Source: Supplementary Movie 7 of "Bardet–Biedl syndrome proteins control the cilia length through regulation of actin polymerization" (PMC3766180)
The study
The authors compare wild-type and Bbs-deficient cells, mainly primary kidney medullary cells from mice, and examine their actin cytoskeleton, movement, adhesion and cilia.

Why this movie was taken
It belongs to a set (Movies 7-10) of micropipette aspiration tests on wild-type and Bbs4-/- cells, with or without Actin-GFP. Cells were trypsinized and tested one at a time in suspension. A cell is positioned at the tip of a coated glass micropipette (inner diameter 6.5-7.5 µm) with a tare pressure of 1 cm H2O, then aspirated to a maximum of 7 cm H2O. Single grey-scale confocal fluorescence panel, no labels; the signal is most likely Actin-GFP, which reports actin. The genotype is not stated for this file. The methods give one image every 1.63 s for 180 s, but this file has only 28 frames, so its interval is uncertain. No scale bar or clock.

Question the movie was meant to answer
How do the cell's shape and its actin signal behave over time under suction from the micropipette?

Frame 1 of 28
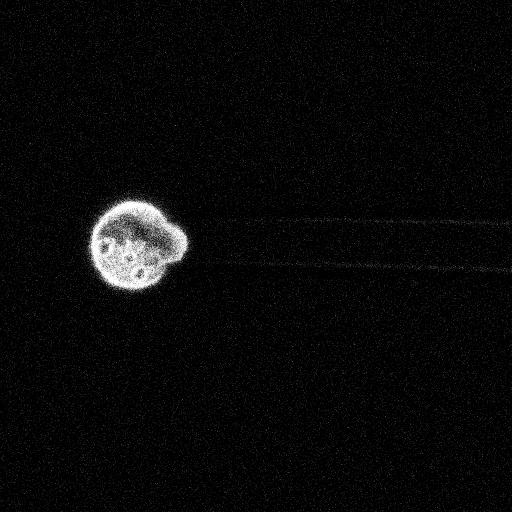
A single kidney medullary cell, detached by trypsin, is being pulled into a micropipette and already resists as a rounded body with a short bulge in the pipette mouth. Without adhesions, such a cell loses its stress fibres and relies mainly on its cortex, a thin actin mesh tensed by myosin II and tethered to the membrane. Suction sets a pressure difference across the part of the cell in the pipette; how far and how fast that part advances depends on cortical tension, cytoplasmic viscosity and membrane-cortex attachment, the properties that loss of a BBS protein might alter.

The signal, probably Actin-GFP, forms a continuous bright rim around the body and over the bulge, so the cortex appears to have been drawn in with the membrane rather than torn from it. Actin-GFP also marks unpolymerized actin, which probably accounts for much of the grainy cytoplasmic signal. The large dim region reaching into the bulge is probably the nucleus, which largely excludes actin; if so, this stiff organelle could limit further entry. Small dark, bright-rimmed compartments are probably vacuoles or endosomes with actin around them. Because the bulge already exists, loading began before this frame, perhaps at the tare pressure.

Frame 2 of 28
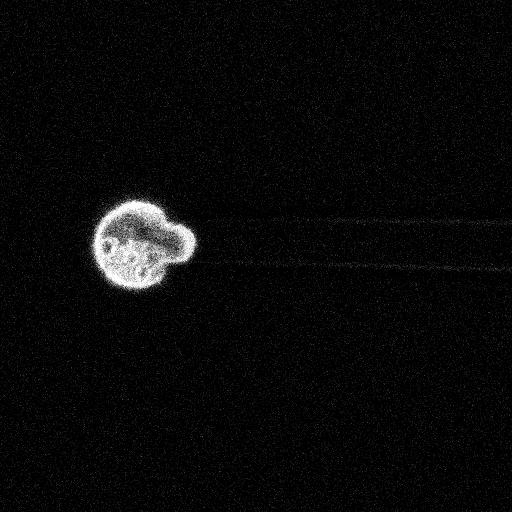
The cell is yielding to suction: the part inside the pipette lengthens by more than a third, from a dome to a short, straight-sided plug with a rounded cap, and a sharper neck forms at the mouth. The rear of the body moves in about a third as far as the tip, as expected if the body gives up volume to the plug and settles against the rim. The plug, already about one pipette radius long, now extends about one and a half. In liquid-drop models of suspended cells, steady pressure above a cortical-tension threshold makes the cell flow in past one radius, whereas an elastic cell would slow and stop; one interval cannot distinguish them.

The actin rim stays continuous around the advancing cap, so cortex and membrane still appear to move together, without a visible actin-free bleb. The dim region advances into the plug as far as the tip does; if it is the nucleus, it is deforming and not yet blocking entry. The vacuole-like compartments change in clarity, probably because they move through the optical section.

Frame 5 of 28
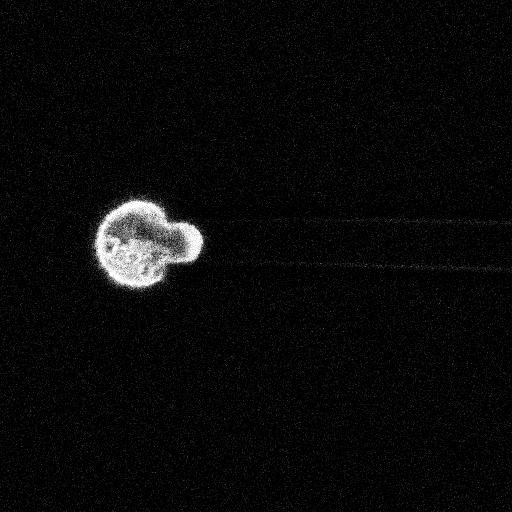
The cell keeps creeping into the pipette, but more slowly: the plug's tip makes its largest step at the start of the interval and smaller ones after, while the rear of the body shifts much less. This slowing suits a viscoelastic cell whose stretched cortex and interior increasingly carry the load, though the pressure over these frames is unknown and three steps cannot rule out continued slow flow.

The main change is at the cap, where a thin actin rim has become a thick, bright crescent. The front of the presumed nucleus advances less than the tip, so the crescent fills a widening gap between them. Actin-rich cytoplasm probably squeezes past the nucleus into the cap, or new filaments assemble under the stretched membrane; total Actin-GFP cannot separate these. A membrane detached from its cortex could also fill with unpolymerized actin, but no old cortex is visible behind as a separate line. The nucleus, if that is what it is, now lags and may be starting to resist.

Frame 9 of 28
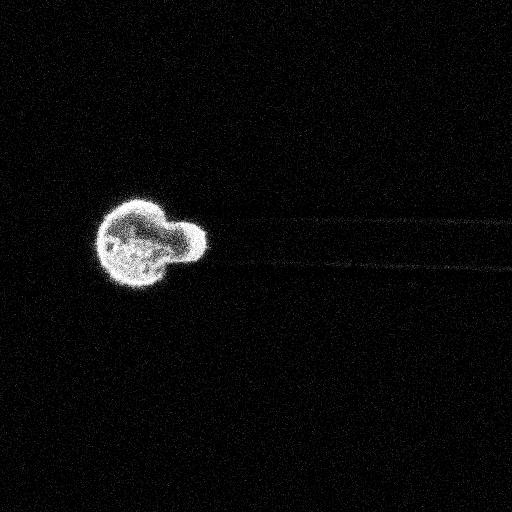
The cell is now in slow creep. The plug's tip advances in small, fairly even steps, while the rear of the body moves in by perhaps a third as much, so the plug itself still lengthens. It is now about as long as the pipette is wide. A simple liquid drop under steady pressure above its threshold would keep flowing in at this length, so the cortex, the interior or both are probably resisting strongly; slow viscous flow or small pressure increases could also give this creep.

The actin-rich cap moves with the tip and still thickens, by roughly a tenth, a little more than half the gain of the previous interval. The front of the presumed nucleus advances only about 60% as far as the tip, the same proportion as before, so the lag that opens the cap persists. That fits a nucleus entering less readily than the cytoplasm around it, with actin-rich cytoplasm or new filaments occupying the growing space ahead. Which of the two fills the cap remains open. The actin rim stays continuous, with no visible bleb.

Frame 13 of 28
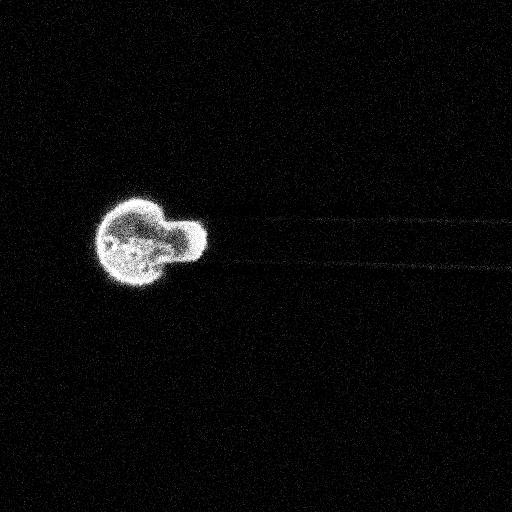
The cell is still entering the pipette, but only just. The pipette drifts slightly toward the body, so the plug's tip looks stationary; measured from the mouth, the plug lengthens by about 5%, less than half the creep of the previous interval, and the rear of the body follows in by about half as much. Suction is now nearly balanced by the cell's resistance. This approach to a plateau fits a viscoelastic solid better than a simple liquid drop, which should keep flowing under constant pressure above its threshold, although a stiff nucleus wedged at the mouth could also slow entry.

The actin-rich cap stays bright and gains almost no thickness, so its build-up levels off as entry does. The front of the presumed nucleus still edges forward with the tip. Its dim region narrows at the neck, with granular cytoplasm encroaching from one side. That may mean pinching at the pipette rim, but a small shift in the optical section could look similar, and the rear vacuole's changed appearance suggests some shift. The cortex remains continuous, without a bleb.

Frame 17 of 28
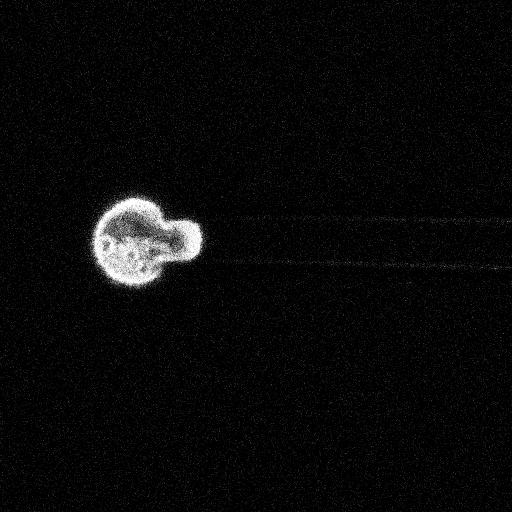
The cell has begun to recoil out of the pipette. The plug lengthens very slightly at first and reaches its greatest length in frame 15; then the tip abruptly steps back toward the mouth, most in the first frame and less in the next. The plug shortens by about a tenth, while the rear of the body moves outward about a third as far as the tip, so material returns to the body. The likeliest cause is a scheduled drop in suction, because a second cell in the set starts its recoil at the same frame, and a related aspiration protocol removes pressure after 180 s and films the recovery (PMC3439462). The stretched cortex and interior would then release stored elastic energy. Myosin II contracting the cortex against steady suction would not explain the shared onset, although no pressure trace confirms the release.

The actin-rich cap retreats with the tip and stays bright, but it starts to thin as soon as the plug shortens. The presumed nucleus also draws back and remains narrow at the neck. The actin rim stays continuous, with no visible bleb.

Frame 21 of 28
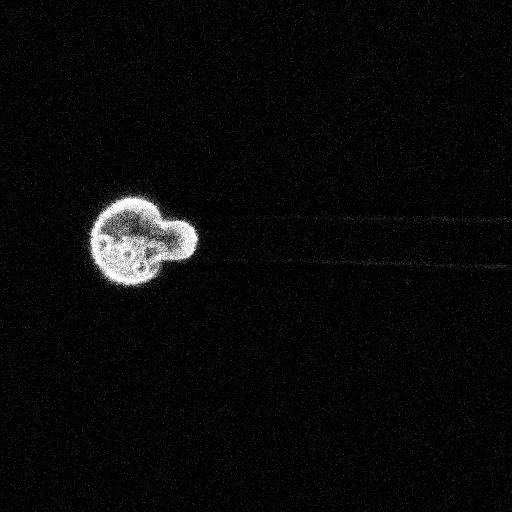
The cell keeps recoiling, in steps that shrink over the interval rather than in a single snap. The plug's tip withdraws further toward the mouth and its cap rounds, while the rear of the body moves outward only about a quarter as far once the pipette's own drift is allowed for; the plug loses about 7% of its length. Most of the recovery is over within about five frames of its start. A decaying return like this is what viscous drag in the cytoplasm and cortex should give when it slows elastic recovery after a drop in load.

The cap's actin signal is softening: the solid bright crescent becomes greyer and grades into the dim region behind it, while the rim around the body stays bright. The crescent thins as the plug shortens, so actin-rich cytoplasm may be flowing back as the tip approaches the nucleus; cap filaments could also be disassembling. Vacuoles near the mouth sharpen at the same time, so a small change in optical section could contribute. The presumed nucleus still spans the neck, and the actin rim remains continuous.

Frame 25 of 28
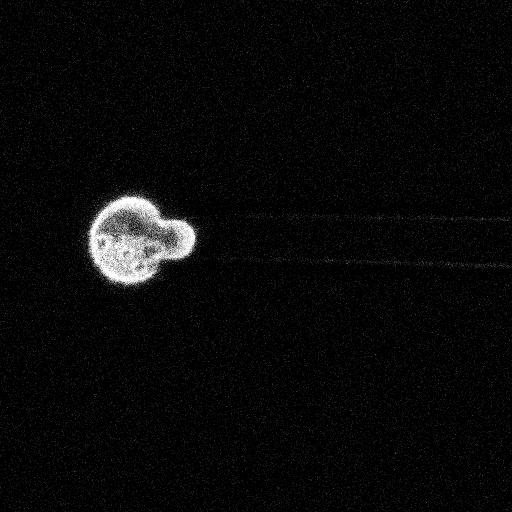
The cell's recoil has nearly run out. The tip of the plug and the rear of the body drift outward together, but most of that is movement of the pipette; measured from the mouth, the plug shortens by only about 2%, close to measurement error. A substantial plug remains, so cortical and internal tension may be close to balance with whatever suction is left, perhaps the tare pressure. Viscous or plastic rearrangement during loading could also leave lasting deformation. Aspirated chondrocytes likewise recover only partly after pressure is removed (PMC3439462), and without a pressure trace the two explanations cannot be separated here.

The cap's actin levels off with the shape: the crescent keeps its thickness and dims only slightly. Actin redistribution therefore relaxes along with the plug rather than lagging clearly behind it, as expected if the space between the tip and the presumed nucleus sets the cap's size. The slightly softened vacuoles suggest a small focus change. The cortex stays continuous, without a bleb.

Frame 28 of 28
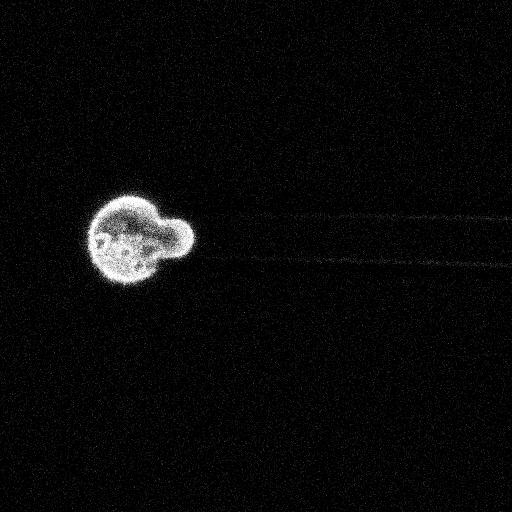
The cell has settled into a near-steady shape. Tip and rear drift outward together by about as much as the pipette itself moves, so the plug does not measurably shorten. It stays longer than the dome of the first frame, so recovery is incomplete: residual suction may still hold the cell, or its cortex and interior may have remodelled while stretched. Only a pressure trace, or watching the cell after full release, would separate these.

Inside, the dim region now runs more evenly through the neck, which fits a nucleus still spanning it and perhaps less pinched. The cap's actin thins only slightly more, and the crescent is now about as thick as in frame 5, when the plug was equally long during loading. The cap has therefore shrunk with the plug rather than dispersed. The rear vacuole regains a sharp, bright rim much like that of the first frame; actin could be gathering around it, but a return of the vacuole to the optical section is more likely. The cortical rim remains continuous, so the cell completes this load and partial recoil without a visible bleb or cortical rupture in this section.

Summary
A suspended kidney cell resists suction mainly with its tensed actin cortex, the viscous cytoplasm beneath it and probably its nucleus. In frame 1 the cell already forms a dome about one pipette radius long. By frame 5 it has flowed in as a straight-sided plug, and actin signal has filled the cap. Entry slows to creep and approaches a plateau, the plug peaking in frame 15 slightly longer than the pipette is wide. Recoil then begins abruptly, decays over about five frames and settles by frames 25-28, having lost only about a third of the plug length gained since frame 1. The cap thins along with the recoil. The cortical rim stays continuous, with no visible bleb, and in bright field (Movie 8, the same cell) the membrane edge stays on the actin rim. A second cell (Movies 9-10) starts to recoil at the same frame, so a scheduled release of suction is the likeliest cause. Real times are uncertain: 1.63 s per frame would give about 44 s in all, but if release came at 180 s, as in a related protocol (PMC3439462), frames are about 12-13 s apart and the film lasts nearly 6 min.

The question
Largely answered for this cell. Under suction it deforms quickly, creeps toward a plateau, then partly recoils, as a viscoelastic body would (frames 1, 5, 15, 21, 28). The signal, probably Actin-GFP, keeps a continuous rim and gathers into a thick cap whose thickness follows plug length in both directions: about the same in frames 5 and 28, greatest in frames 14-15. The cap may be filaments or actin-rich cytoplasm. Stiffness and viscosity cannot be derived without pressure, scale and a reliable interval, and the pressure release is inferred. In aspirated chondrocytes the leading cortex often broke down and rebuilt (PMC3439462); no such break is seen here. Actin-GFP itself stiffens mesenchymal stem cells and reduces their blebbing (PMC4769141), so the label may contribute. One cell of unstated genotype says nothing about the effect of Bbs4 loss.

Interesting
1. The cap thickens and thins with plug length, with little difference between loading and unloading. Cytoplasm may simply pool in the space ahead of a lagging nucleus, rather than the cell building a lasting reinforcement. Confidence is moderate, because the signal is partly saturated and only one section is seen. Co-imaging a filament probe with free cytosolic fluorescent protein, with and without latrunculin or myosin II inhibition, would separate these.

2. The dim region, probably the nucleus, advances only about 60% as far as the tip in frames 2-9, narrows at the neck from about frame 10 through early recoil and partly widens by frame 28. A deformed nucleus could help set the plateau and slow the recoil. Confidence is moderate, because one optical section can mislead. A DNA dye, z-stacks and lamin A/C depletion would test it.

3. Several vacuole-like compartments have actin-bright rims, and the rear one is sharp in frame 1, less so in mid-movie and sharp again by frame 28. They could be actin-coated endosomes or macropinosomes responding to membrane slack. Confidence is low, since movement through the optical section explains the change well. Dextran uptake, endosomal markers and fast z-stacks during loading and release would tell.

